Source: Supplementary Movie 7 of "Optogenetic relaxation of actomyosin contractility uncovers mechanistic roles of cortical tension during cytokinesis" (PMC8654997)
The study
The authors build an optogenetic tool, OptoMYPT, intended to let blue light control where a phosphatase-binding fragment of MYPT1 sits in the cell, and test what this does to actomyosin in cultured cells and frog embryos.

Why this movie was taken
It tests the tool in a living tissue, the animal pole of stage 12 Xenopus laevis gastrulae injected with mRNA. Top row: control embryo with SspB-mScarlet-I. Bottom row: embryo with SspB-mScarlet-I-MYPT169 (MYPT1 residues 1–169, which bind PP1c). Left column: the mScarlet-I construct ("mScl"). Right column: Lifeact-miRFP703, reporting F-actin. All panels are greyscale. Both embryos also carry the membrane-anchored light-sensitive partner Stargazin-mEGFP-iLID (not shown). Blue light was given globally, as 500 ms pulses every 20 s; the related graph gives 10–50 min for the light period, but the movie has no light marker. 61 frames; the clock runs 00:00 to 01:00, read as hours:minutes (units not printed). Scale bar 20 µm.

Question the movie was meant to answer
Does blue light change where each construct is found, and does anything change in the F-actin or cell–cell junctions, in control and MYPT169 embryos?

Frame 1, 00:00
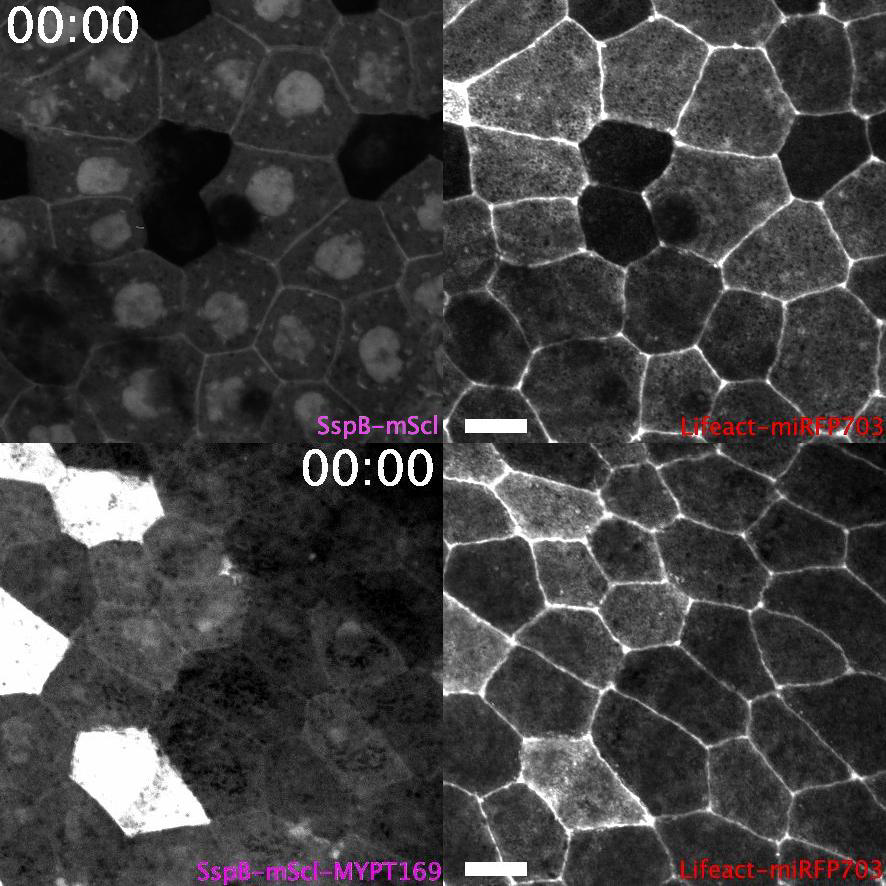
The animal-pole epithelium of the gastrula is a sheet of cells joined at their apical edges, where actomyosin pulls along the junctions and across the apical cortex. Myosin II contracts when its regulatory light chain is phosphorylated, and PP1c, directed by MYPT1, removes that phosphate. Blue light should make membrane-anchored iLID bind SspB, so MYPT169 would carry PP1c to the cortex and should lower tension there; SspB-mScarlet-I alone tests for effects of light and recruitment.

At the start, both epithelia are intact, with Lifeact concentrated along mostly straight junctions and at vertices, as expected of junctions under tension, though Lifeact reports F-actin, not myosin activity or force. In the control, SspB-mScarlet-I lies mainly in nuclei and cytoplasm, as a small freely diffusing protein would. Its faint outline at cell borders may be residual dark binding to iLID. Cells inherited the mRNA unevenly, and a few lack the construct almost entirely. MYPT169 expression is more uneven still: a few cells are so bright that the display saturates and hides the construct's location, while most neighbours are dim, some with faint nuclei and little border enrichment. Those brightest cells still have ordinary polygonal outlines, so high expression alone has not visibly disrupted their junctions.

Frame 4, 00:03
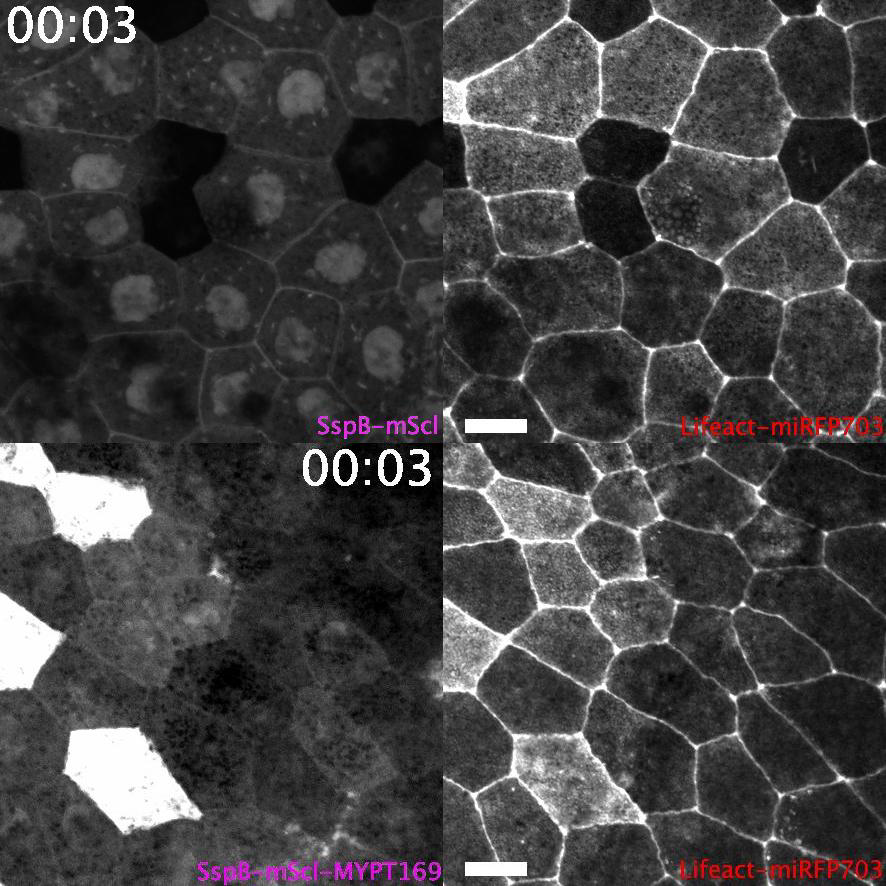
Both epithelia are still at baseline, with the constructs showing no sign of recruitment. If the graph's timing applies here, blue light has not yet started. SspB-mScarlet-I stays strongest in control nuclei, with the same faint outline at cell borders. MYPT169 gains no border enrichment in the dim cells, and its location in the saturated cells remains unreadable. Junctions keep their neighbours and mostly straight Lifeact outlines, so the small shared displacement of the MYPT169 sheet is drift.

The apical cortex is nonetheless remodelling. At 00:03 medial Lifeact rises across much of the MYPT169 sheet, with diffuse patches in several cells, including one beside a very bright expresser; in one cell it nearly doubles within a minute. Spontaneous F-actin pulses are usually faint by the gastrula stage, but gastrula ectoderm can pass a rise in apical F-actin from cell to cell after a wound (PMC10918254). This may be a similar excitable response to an unseen stimulus, and no clear apical constriction accompanies it. In one control cell, small round Lifeact spots, about 1.5–3.5 µm across, fill from 00:02 a round area that had been dark for both Lifeact and SspB. They may be actin on vesicles, or simply cortex uncovered as an overlying object left. These fluctuations set the background against which any light response must be judged.

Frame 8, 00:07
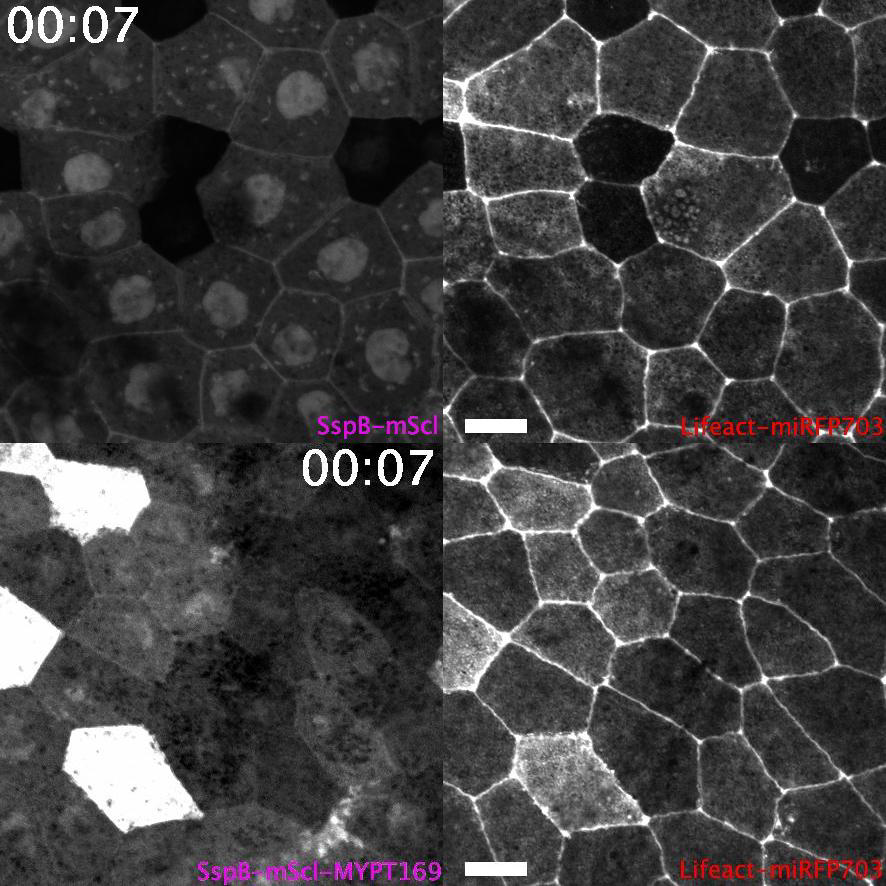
Both epithelia remain at baseline, and the MYPT169 cells have let their brightest medial actin patches disassemble. The patches beside the very bright expresser and in a more distant neighbour are largely gone by 00:04, whereas the small cells and the highest expressers lose medial Lifeact only slowly through 00:07. The patches are thus bursts of about a minute riding on a broader, slower rise, probably brief local actin assembly followed by turnover. Lifeact cannot show whether myosin was engaged. Junctions keep their neighbours and mostly straight outlines, but one short border at the end of an elongated cell shrinks from about 10 to 8 µm, so junction remodelling is already under way without light.

In the control cell, the round Lifeact spots persist, and several look larger and more distinct by 00:07. That favours real actin-rich structures, perhaps on vesicles near the apical surface, over cortex merely being uncovered, but this movie cannot tell secretion from uptake.

SspB-mScarlet-I stays mainly nuclear, and MYPT169 shows no new border enrichment in the readable cells. A MYPT169-rich speckled mass does spread along the borders of one cell, probably a protrusion from a strongly expressing deep cell. Actin thus comes and goes in both embryos without visible recruitment of either construct.

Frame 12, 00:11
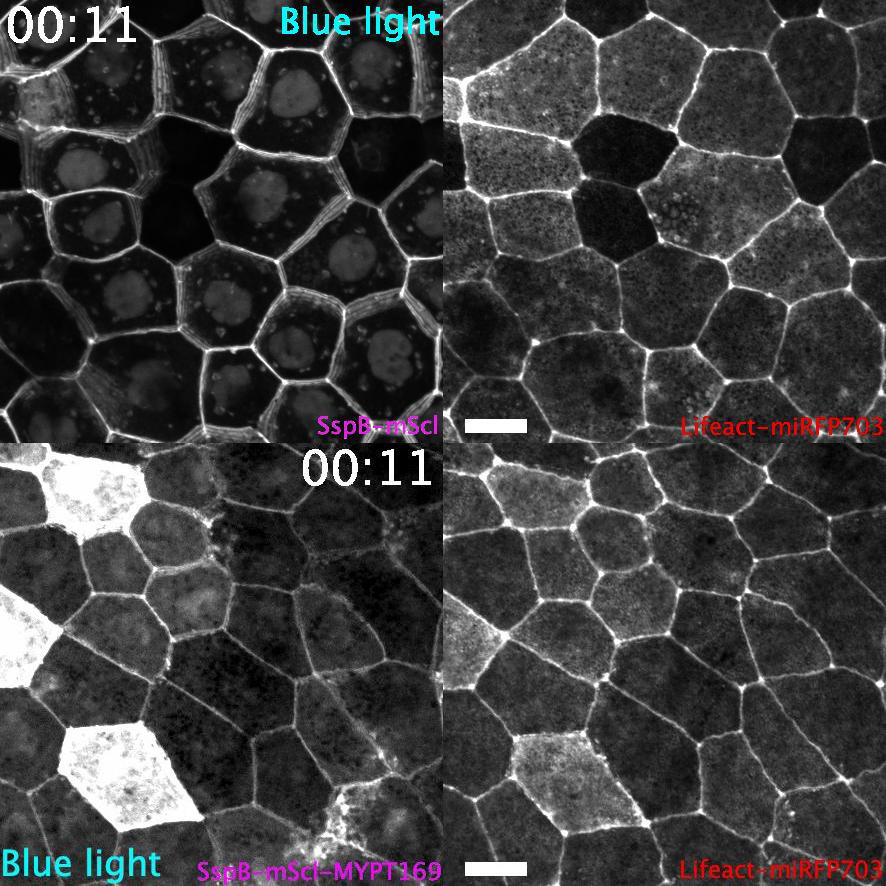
Blue light has now switched on the iLID–SspB interaction, and both constructs move to the plasma membrane within one frame interval. The movie carries a light label after all, first shown at 00:11, and no recruitment is visible through 00:10. Control cells largely clear SspB-mScarlet-I from the cytoplasm and concentrate it along their borders, which go from about equal to the cell interior to nearly three times brighter. Their nuclei keep more, probably because that pool must first pass through nuclear pores. The parallel lines beside many borders are probably sloping lateral membranes captured at successive depths, suggesting recruitment along the cell sides, not just at apical junctions. Cells lacking the construct stay dark.

MYPT169 now outlines many dim cells that had no clear borders before, with less contrast than the control construct. The brightest expressers lose some of their saturated interior signal and already show brighter rims, consistent with cytoplasmic depletion.

Lifeact outlines and cell neighbours remain essentially unchanged in both embryos. Binding is thus faster than any visible junctional response; if recruited PP1c is dephosphorylating myosin, relaxation has not yet reshaped the cells. In a second control cell, a round dark area still present at 00:09 has filled with Lifeact spots, repeating the sequence seen in the first.

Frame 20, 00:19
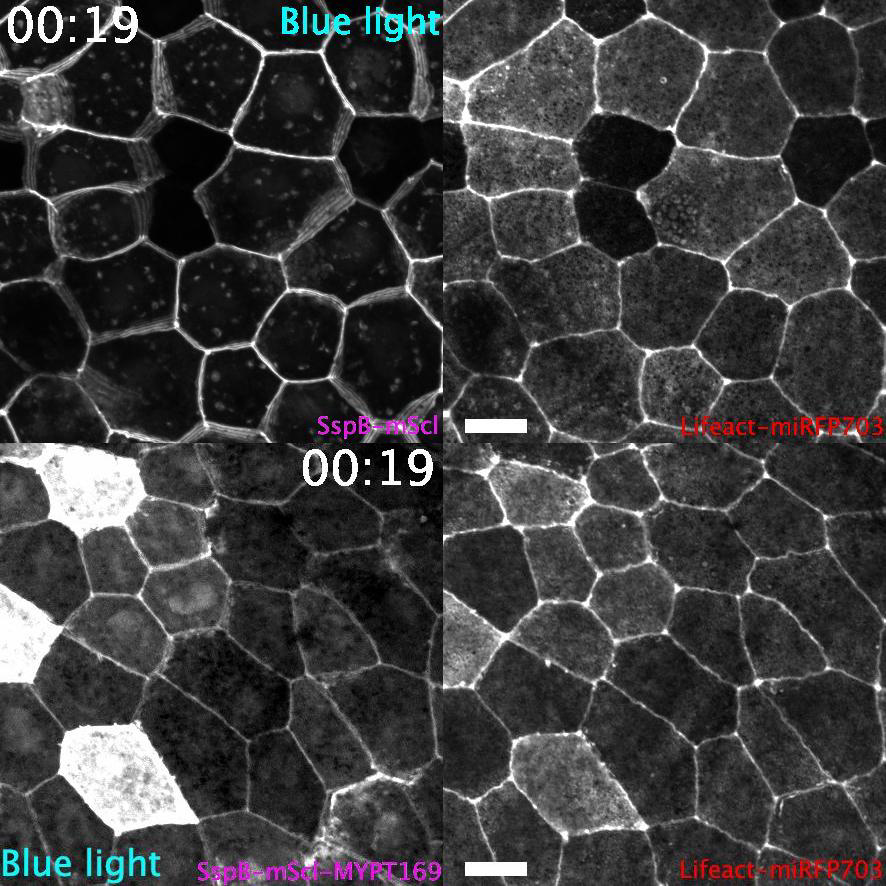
The control cells have now drained their nuclear SspB-mScarlet-I, supporting nuclear-pore passage as the slow step. Their nuclei fall from about three times the cytoplasm at 00:11 to barely above it by 00:19, losing half of that excess in about two minutes, while the borders stay strongly marked. Membrane iLID probably traps each molecule that escapes, pulling the nuclear pool down over minutes. Puncta left inside these cells could be endomembranes carrying Stargazin-iLID.

MYPT169 also stays on the borders, but with less contrast: several dim cells retain cytoplasmic haze and visible nuclei, and the brightest expressers remain near saturation. The larger fusion may leave nuclei more slowly, PP1c or other partners may retain it, or iLID may be limiting.

Some Lifeact-marked MYPT169 junctions look slightly bent or uneven, but control junctions undulate as much, so this is not yet a loss of tension that can be ascribed to PP1c. Both sheets stay intact and keep their neighbours. The Lifeact spots persist in the first control cell, fainter by 00:19, and remain faintly visible in the second. About eight minutes of recruitment has produced no decisive actin or junctional response.

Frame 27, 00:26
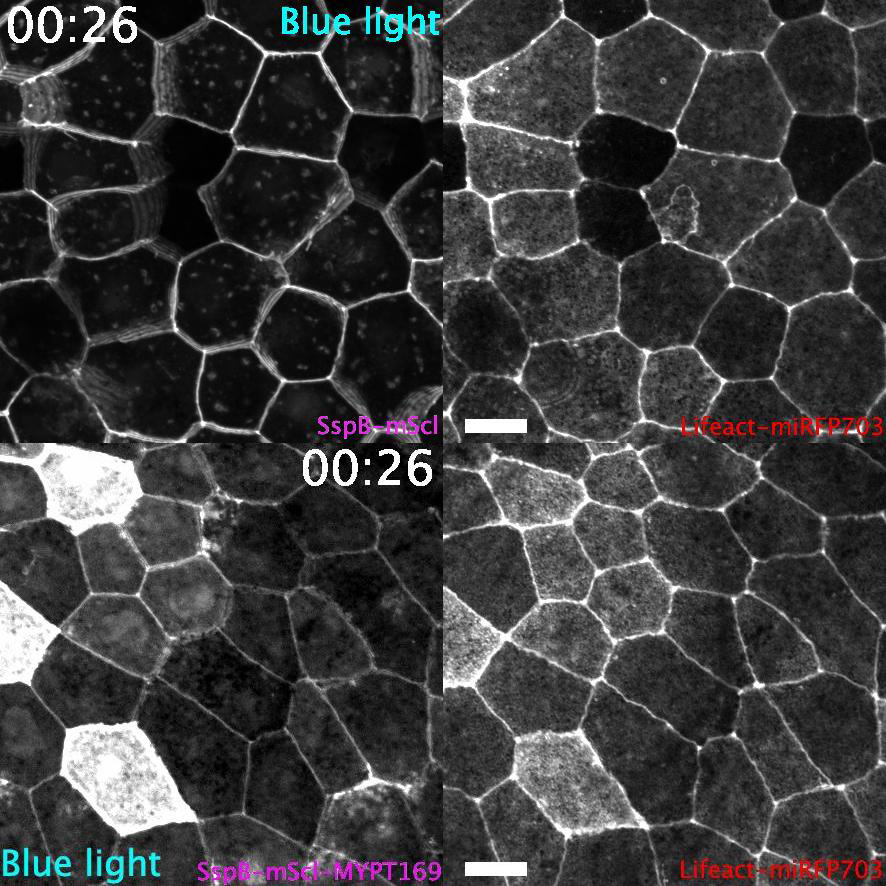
The highest MYPT169 expressers keep slowly clearing their cytoplasm, without obviously adding more construct to the cortex. Their interiors dropped in one step when light came on and have eased only slightly since, so by 00:26 the rims present since then, and in one cell a bright central area that is probably its nucleus, stand out more. Slow release of a large nuclear and cytoplasmic pool could explain this, though bleaching may also lower the signal. Control SspB-mScarlet-I stays at the borders.

A few long MYPT169 borders between elongated cells now undulate more clearly. This would fit reduced line tension after PP1c recruitment, but across the sheet the bending is still no greater than in the control, and every cell keeps its neighbours. Lifeact rises across much of the MYPT169 sheet, at junctions as well as medially, most clearly at 00:26, so F-actin is not being lost; because the rise is so widespread, a shared cortical response and a focal shift are both possible.

In the first control cell, a scalloped actin line begins to draw around the spots at about 00:22 and nearly encloses them by 00:24. Spots remain inside it at 00:24–00:25 and then fade, so the line forms around them rather than replacing them. It could be actin gathering at the edge of an overlying or engulfed object, an event unrelated to MYPT169.

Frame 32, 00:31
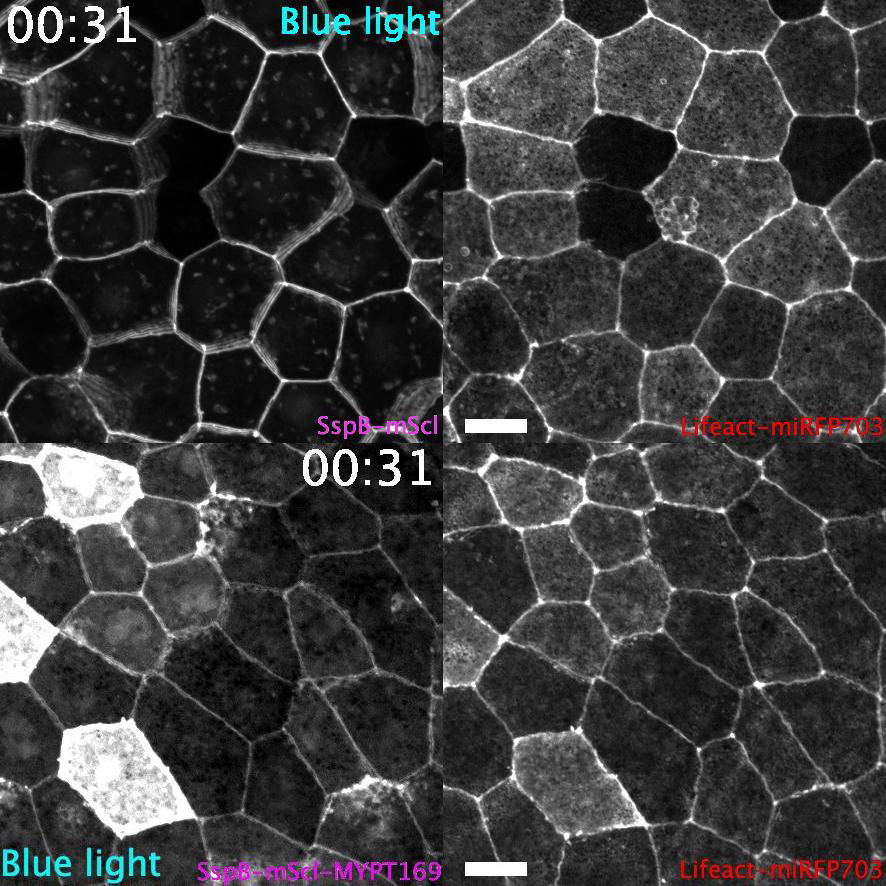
The MYPT169 cells lose the broad Lifeact rise, which persists at 00:27, fades by 00:28 and is gone by 00:29. Medial signal falls by about a quarter and junctional signal by about a sixth, so the change involves the whole apical cortex, not medial actin alone, and it was transient rather than a sustained response to recruitment. A slow shared pulse of cortical assembly or a focal shift could each explain it. Control Lifeact moves the other way, brightening at junctions and medially by 00:30, so the drop cannot simply be credited to PP1c.

A few long MYPT169 junctions stay modestly wavy, and some borders look beaded, but neighbours do not exchange. Two of the brightest expressers each extend a short spike at about 00:28–00:29. These may be filopodia or membrane folds; since these cells already had rough, beaded edges before light, they do not by themselves show a slackened cortex, and the saturated construct signal makes even thin membrane visible.

In the control cell, the scalloped line breaks up by 00:31 into a compact cluster of actin rings against the border with its unlabelled neighbour.

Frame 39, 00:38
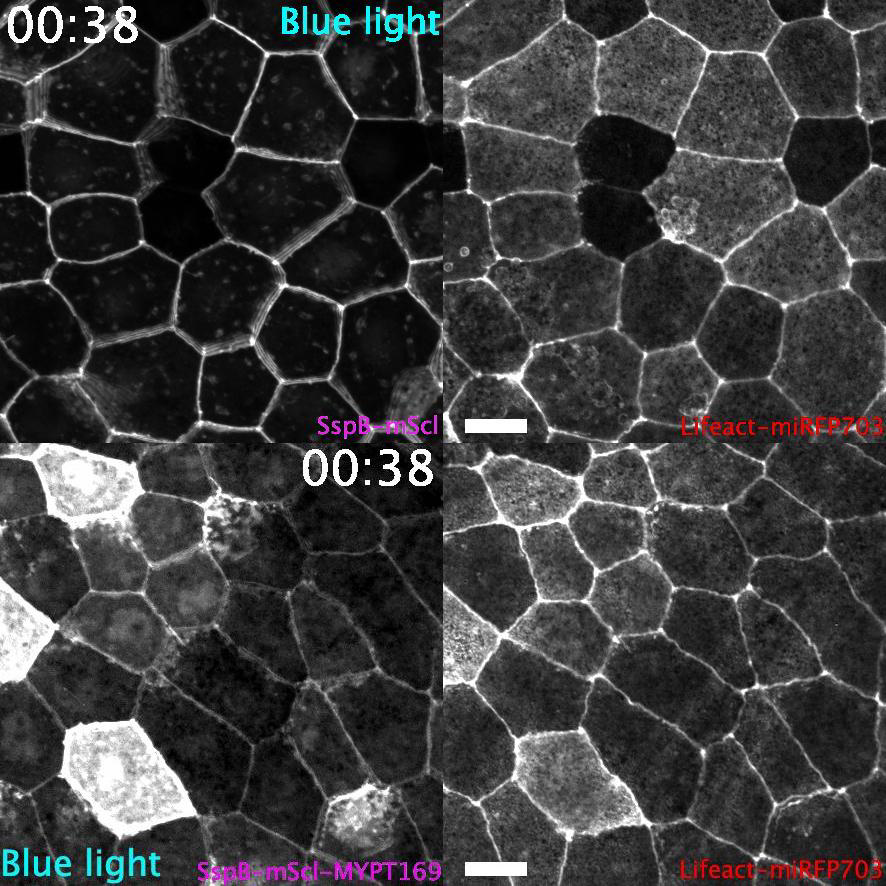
The MYPT169 epithelium is rebuilding F-actin while the construct remains recruited. Lifeact stays flat from 00:29 to 00:36, then strengthens at 00:37–00:38 on the borders and across the medial cortex of the small cells and highest expressers. Control junctions change less, so this may be a cortical response to altered tension, though a similar earlier rise reversed and focus could contribute. Several long borders between elongated cells undulate, while those among the small cells remain nearly straight even though these cells carry more MYPT169. Any relaxation is therefore local, and across the sheet it is not yet distinct from the control. Neighbours do not exchange.

The brightest expressers keep clearing their cytoplasm, exposing persistent nuclei and bright rims; unlike in control cells, nuclear release is still incomplete. MYPT169-rich patches also enlarge within dim cells' outlines, one becoming a rounded mass, without an equally bright Lifeact cell in the same place. These are probably high-expressing deep cells or basal protrusions beneath the surface, moving or coming into focus.

Control SspB stays at the borders. Distinct actin rings now appear in other control cells too, including ones that began with round areas dark in Lifeact, so that activity does not require MYPT169.

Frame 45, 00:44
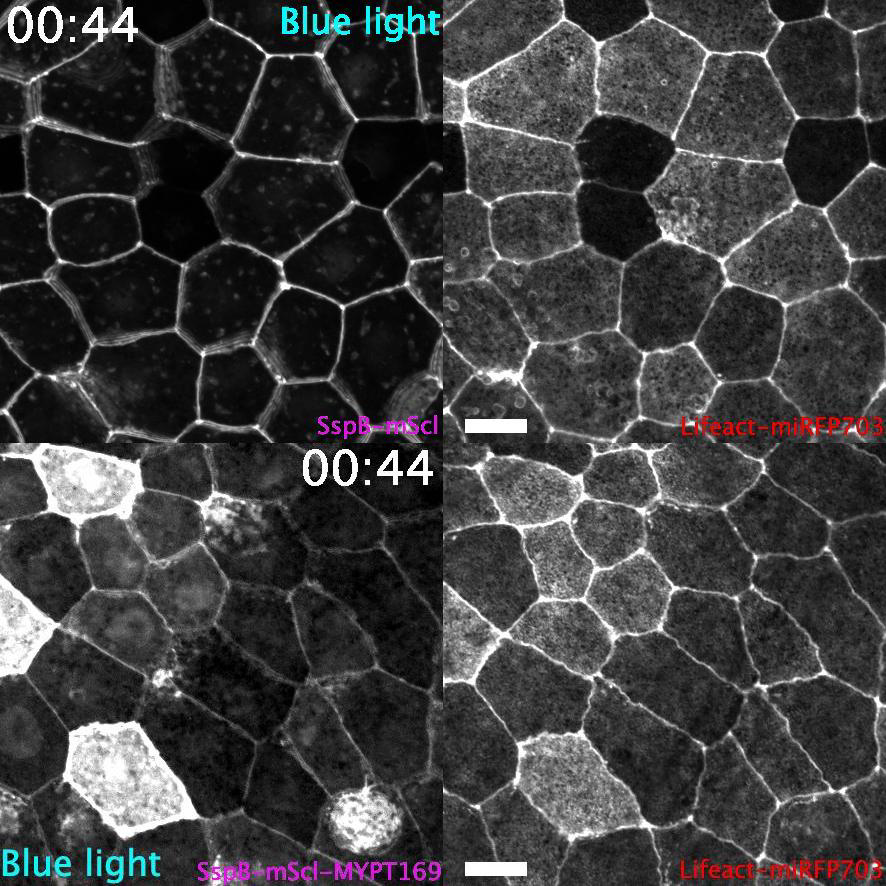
The MYPT169 cells are sustaining their second F-actin rise rather than reversing it as they did near 00:28. Through 00:44, the small cells and highest expressers gain medial Lifeact and keep strong junctional Lifeact, so actin is not being stripped from the cortex. Many of these cells also carry more MYPT169, but that link is weak: control cells lacking SspB are also dim in Lifeact, so the injected mRNAs are probably inherited together. Several control cells brighten medially too, which argues against a purely PP1c-driven response.

MYPT169 borders are now wavier than the control's for the first time: the typical border strays about 0.15 µm from a smooth arc, up from 0.09 µm before light, against about 0.10 µm in the control. The change is clearest in long borders between elongated, dimly expressing cells and small among the small cells. Abundant actin with bent junctions fits lower, uniform line tension, but wavy junctions can also come from unbalanced high tension (PMC6424563), and neighbours still hold.

The MYPT169-rich mass rounds into a nearly spherical body about 22 µm across by 00:41–00:44, with only faint Lifeact arcs and specks around it. It is probably a deep cell rounding up or rising into focus.

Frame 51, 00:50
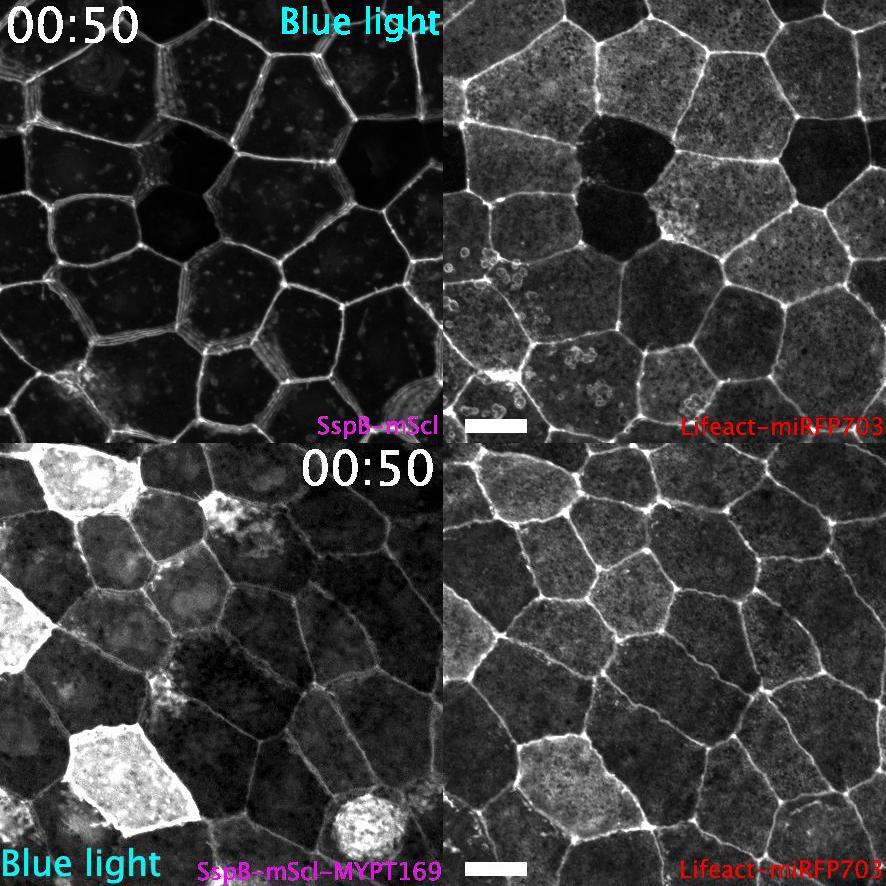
The MYPT169 cells are now letting their second F-actin rise decay under continuing blue light, so it was longer than the first but not sustained. Medial and junctional Lifeact both ease by about a tenth through 00:50, while MYPT169 remains on the borders. The cortex is therefore not tracking recruitment simply; slow actin turnover or a focal change remains possible.

Long borders stay wavy, while borders among the small cells stay much straighter. Uneven loss of line tension could explain this, with adhesion still preserving every neighbour contact. The short border that was already shrinking before light has continued down to about 4 µm, drawing several vertices together. That steady shortening means not every junction has simply gone slack; neighbouring cells may be pulling or pushing it closed.

Control cells form many more actin rings, about 3–4 µm across, in clusters across several neighbours by 00:50, without matching SspB rings. Their size and grouping fit actin-coated vesicles near the apical surface, possibly secretory.

The MYPT169-rich sphere stays round without visibly dividing, while a compact patch elsewhere loosens into speckles, consistent with a moving subsurface protrusion.

